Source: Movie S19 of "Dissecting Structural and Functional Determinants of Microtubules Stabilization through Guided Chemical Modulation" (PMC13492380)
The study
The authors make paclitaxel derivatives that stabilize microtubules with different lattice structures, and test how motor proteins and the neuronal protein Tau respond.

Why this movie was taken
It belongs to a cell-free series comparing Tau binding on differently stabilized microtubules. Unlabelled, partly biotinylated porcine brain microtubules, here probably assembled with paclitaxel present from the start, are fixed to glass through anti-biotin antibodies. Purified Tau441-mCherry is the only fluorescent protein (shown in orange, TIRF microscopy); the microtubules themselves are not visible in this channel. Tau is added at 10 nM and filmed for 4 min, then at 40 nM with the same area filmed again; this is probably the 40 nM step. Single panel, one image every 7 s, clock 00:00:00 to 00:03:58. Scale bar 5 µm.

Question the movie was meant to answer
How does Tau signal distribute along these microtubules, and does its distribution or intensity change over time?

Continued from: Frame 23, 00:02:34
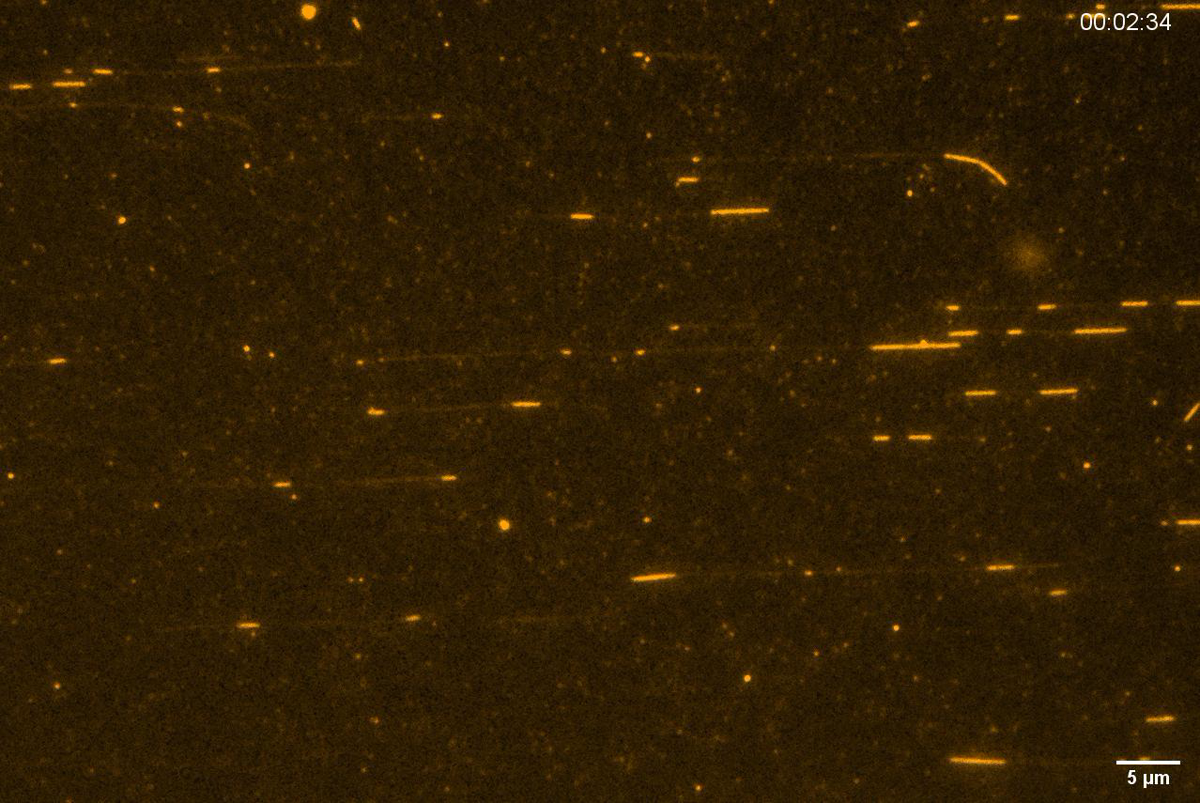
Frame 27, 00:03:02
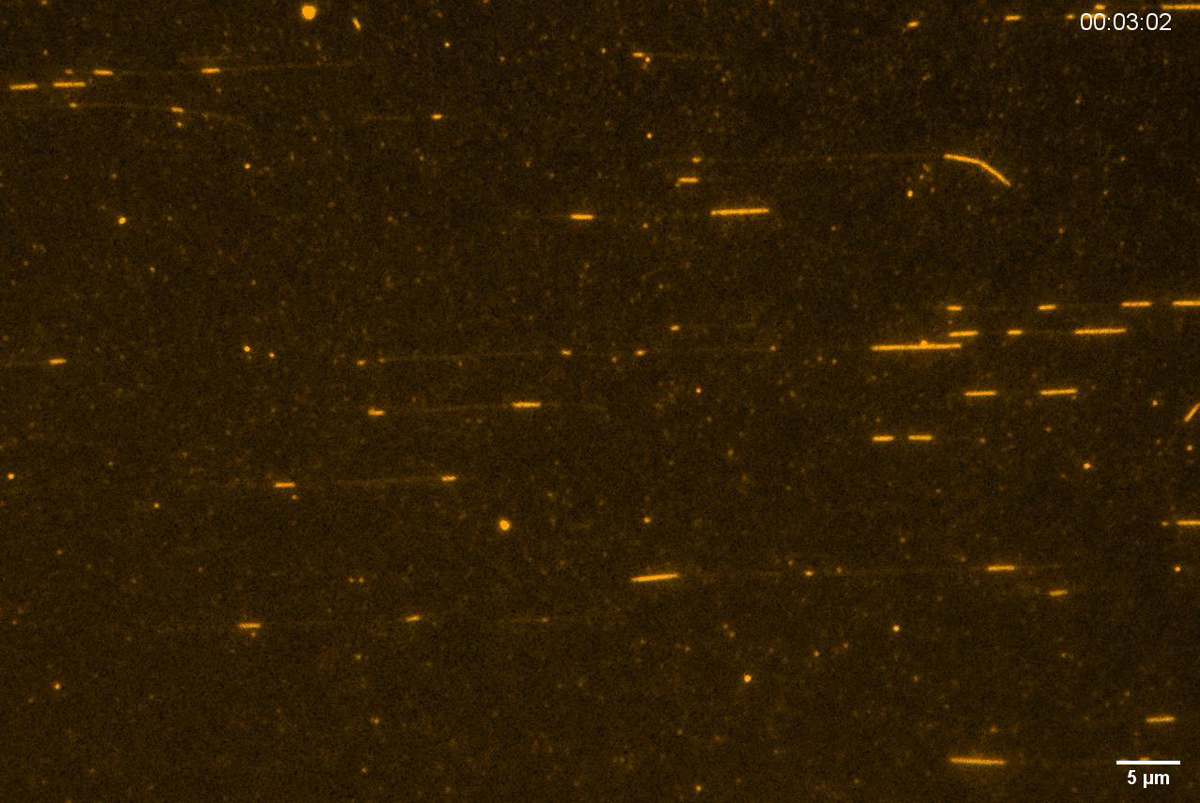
Tau envelopes are still creeping outward, but by small steps at a minority of edges, so the system is slowing rather than fully at rest. On at least four filaments, growth narrows the gap to the next patch in line: a short domain near the merged patch and one on the far-left filament each gain about 0.4 µm, another left-hand domain gains about 0.5 µm, and two facing edges on the filament above the merged patch each add 0.2–0.3 µm. These rates are under 20 nm/s. The merged patch and most other long domains hold their length.

The curved patch, nearly stalled since early on, advances roughly 0.3 µm at its outer, bent end in the last 7 s. If this persists, the stall was a barrier crossed rarely, although slight movement of a loosely held microtubule end could contribute.

No dense domain clearly retreats, breaks up or newly merges. Tau is therefore well retained overall, whether edge loss is slow or balanced by addition. Between domains Tau stays faint, suggesting that lattice still resists conversion.

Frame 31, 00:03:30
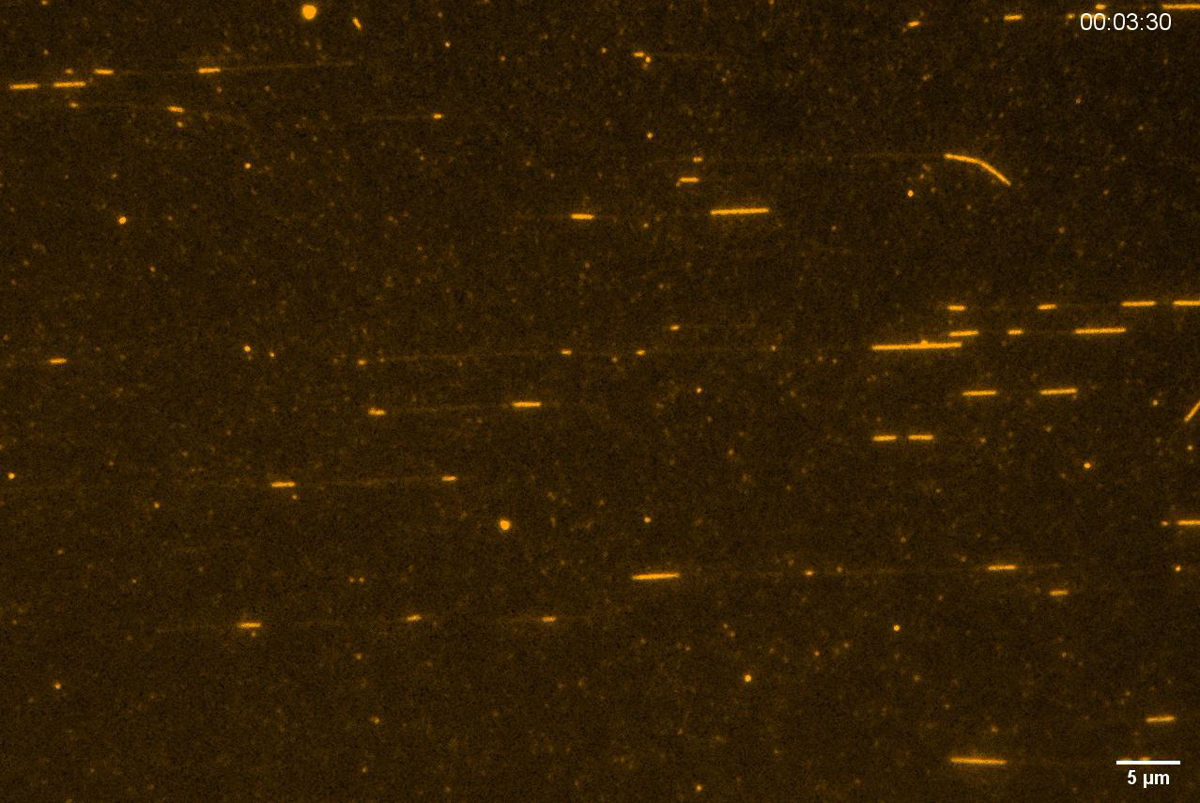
Tau can still nucleate new dense domains after most envelope edges have stalled. On the microtubule carrying two short patches in line, a weak smudge on the faint thread sharpens into a focus within about 14 s, then brightens and lengthens to nearly 1 µm. Late seeding argues that free Tau remains sufficient for cooperative binding. The delay probably reflects a rare local event, such as several Tau molecules clustering or a stretch of lattice compacting.

Established envelopes change little: a few short or medium domains gain 0.2–0.3 µm, each mainly at one end, while the merged and long straight domains hold. The curved domain keeps its recent step for another 28 s without extending, which favours a real advance followed by another stall over brief movement of the microtubule end.

The small off-lattice spots near the curved domain stay in place, as expected for Tau stuck to the glass. Dense Tau on the microtubules shows no clear loss either, and sparse Tau between domains stays faint.

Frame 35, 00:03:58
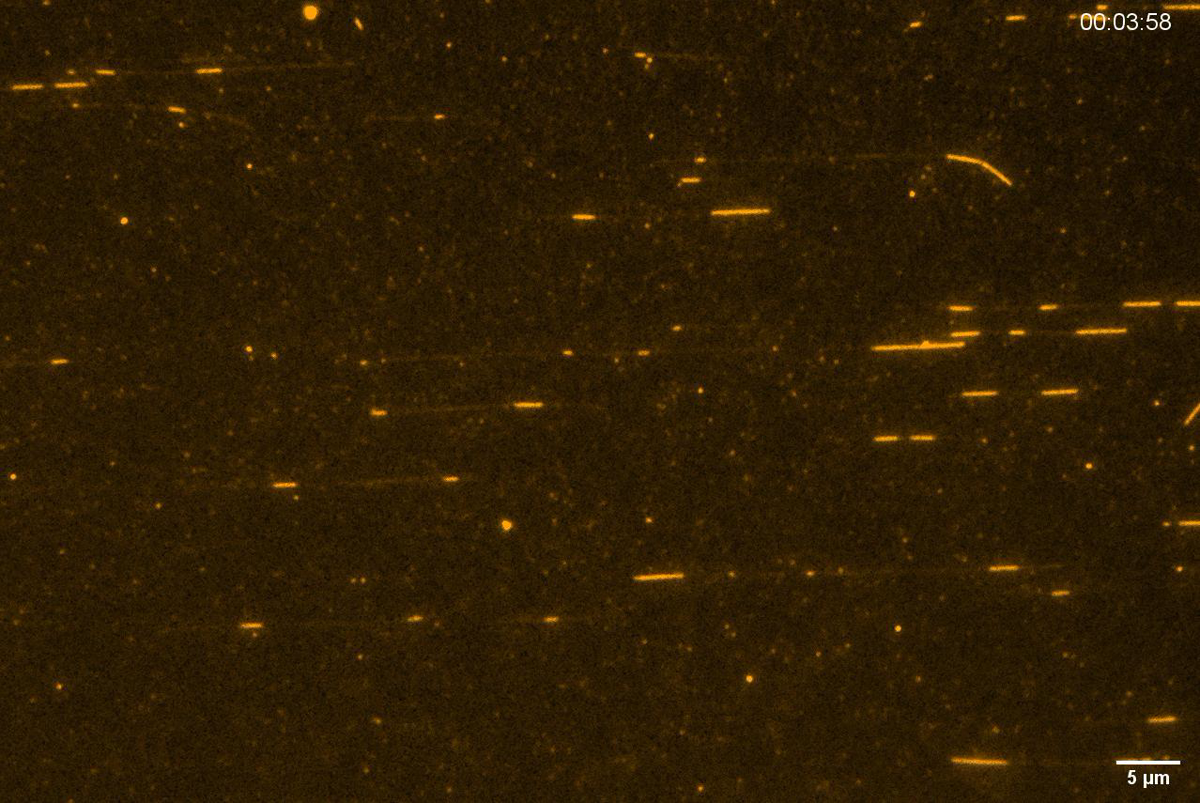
Tau envelopes end the recording close to a standstill, with slow, local addition and no clear retreat. The short domain above the merged patch lengthens stepwise by about 0.4–0.5 µm, mainly toward the next patch in line. The merged patch and one of the long straight domains each add about 0.2–0.3 µm at one end, so even mature edges are not fully locked, while the curved domain holds. The recently nucleated domain stays near 1 µm, so even a young envelope can pause.

One new Tau focus appears in the last image, on the faint thread beside a long patch. It may be another nucleation, but its persistence cannot be tested.

Over four minutes, dense Tau has seeded, spread and merged, yet sparse binding between domains remains weak. Local lattice resistance, perhaps from paclitaxel-driven expansion or structural boundaries, probably explains this patchiness, although slow nucleation or an addition–loss balance at edges could contribute. Testing that requires lattice measurements.

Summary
Tau441-mCherry binds these stabilized microtubules in two modes: a faint, sparse coat, and dense, sharp-edged domains that behave like the cooperative envelopes known from other reconstitutions. At 00:00:00 a few dense domains, up to about 3.5 µm long, are already present, perhaps left from 10 nM. Sparse binding rises at 00:00:07, probably as fresh Tau arrives. By 00:00:28 Tau has seeded new foci, several have elongated, and the domain on a bend has grown from about 2.7 to 5 µm. Neighbouring domains then merge, one pair forming a 4.5 µm segment by 00:01:31. Growth is selective and often one-sided; the longest domain reaches about 7 µm by 00:02:34. It then slows, although Tau nucleates another lasting domain around 00:03:30. By 00:03:58 most edges are stalled, with lattice between domains still sparsely bound. Bound Tau probably recruits more beside it by compacting lattice, as Tau can do on paclitaxel microtubules [PMC13619133], while expanded or structurally different stretches may resist; lattice spacing was not measured.

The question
Tau distributes unevenly, as discrete dense domains separated by weakly bound lattice, and this pattern changes with time. Total dense length rises about sixfold, from roughly 16 µm at 00:00:07 to 66 µm at 00:01:03, then more slowly to about 95 µm by 00:03:58, so it nears a plateau without quite reaching it. Signal between domains appears early and never thickens. Brightness within a long straight domain that stays below the display limit varies little after 00:00:14, so the gain comes from more and longer domains rather than denser ones; other domains lie close to the limit. Most immobile spots keep their brightness, so bleaching is small. Without a tubulin channel, coverage per microtubule is unknown. Two sister films, which file order suggests are the 40 nM steps on two paclitaxel derivatives, begin with microtubules already coated over most of their length. Sparse patchiness is therefore not inherent to Tau in this assay, but the assignment to paclitaxel remains inferred.

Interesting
First, at least six merged domains arose from two foci sitting at the ends of the stretch they finally filled, and they grew inward while the outer ends held (00:00:14 to 00:01:45). Facing edges moved at about 10–50 nm/s, no faster overall than edges on open lattice and without clear acceleration, so conversion helped by Tau on both sides is not needed. Perhaps the ends mark lattice boundaries, such as protofilament-number switches, which drug-assisted assembly can create [PMC8713758]. The pattern is clear, the cause is not; labelled tubulin or cryo-electron microscopy of the same stretches would test it.

Second, Tau edges advance in steps, mainly at one end; the longest domain gains about 1.2 µm between 00:01:45 and 00:02:13, then slows. Because paired domains on what looks like one microtubule grow in opposite directions, polarity alone cannot explain this. Repeated Tau washout and re-addition on polarity-marked microtubules would show whether stall sites recur.

Third, some foci on one long filament are present from 00:00:00 and stay point-like to 00:03:58 while others elongate. They may be arrested nuclei, lattice defects or small aggregates. Persistence is clear, identity is not; photobleaching recovery and defect marking with labelled tubulin could distinguish them.

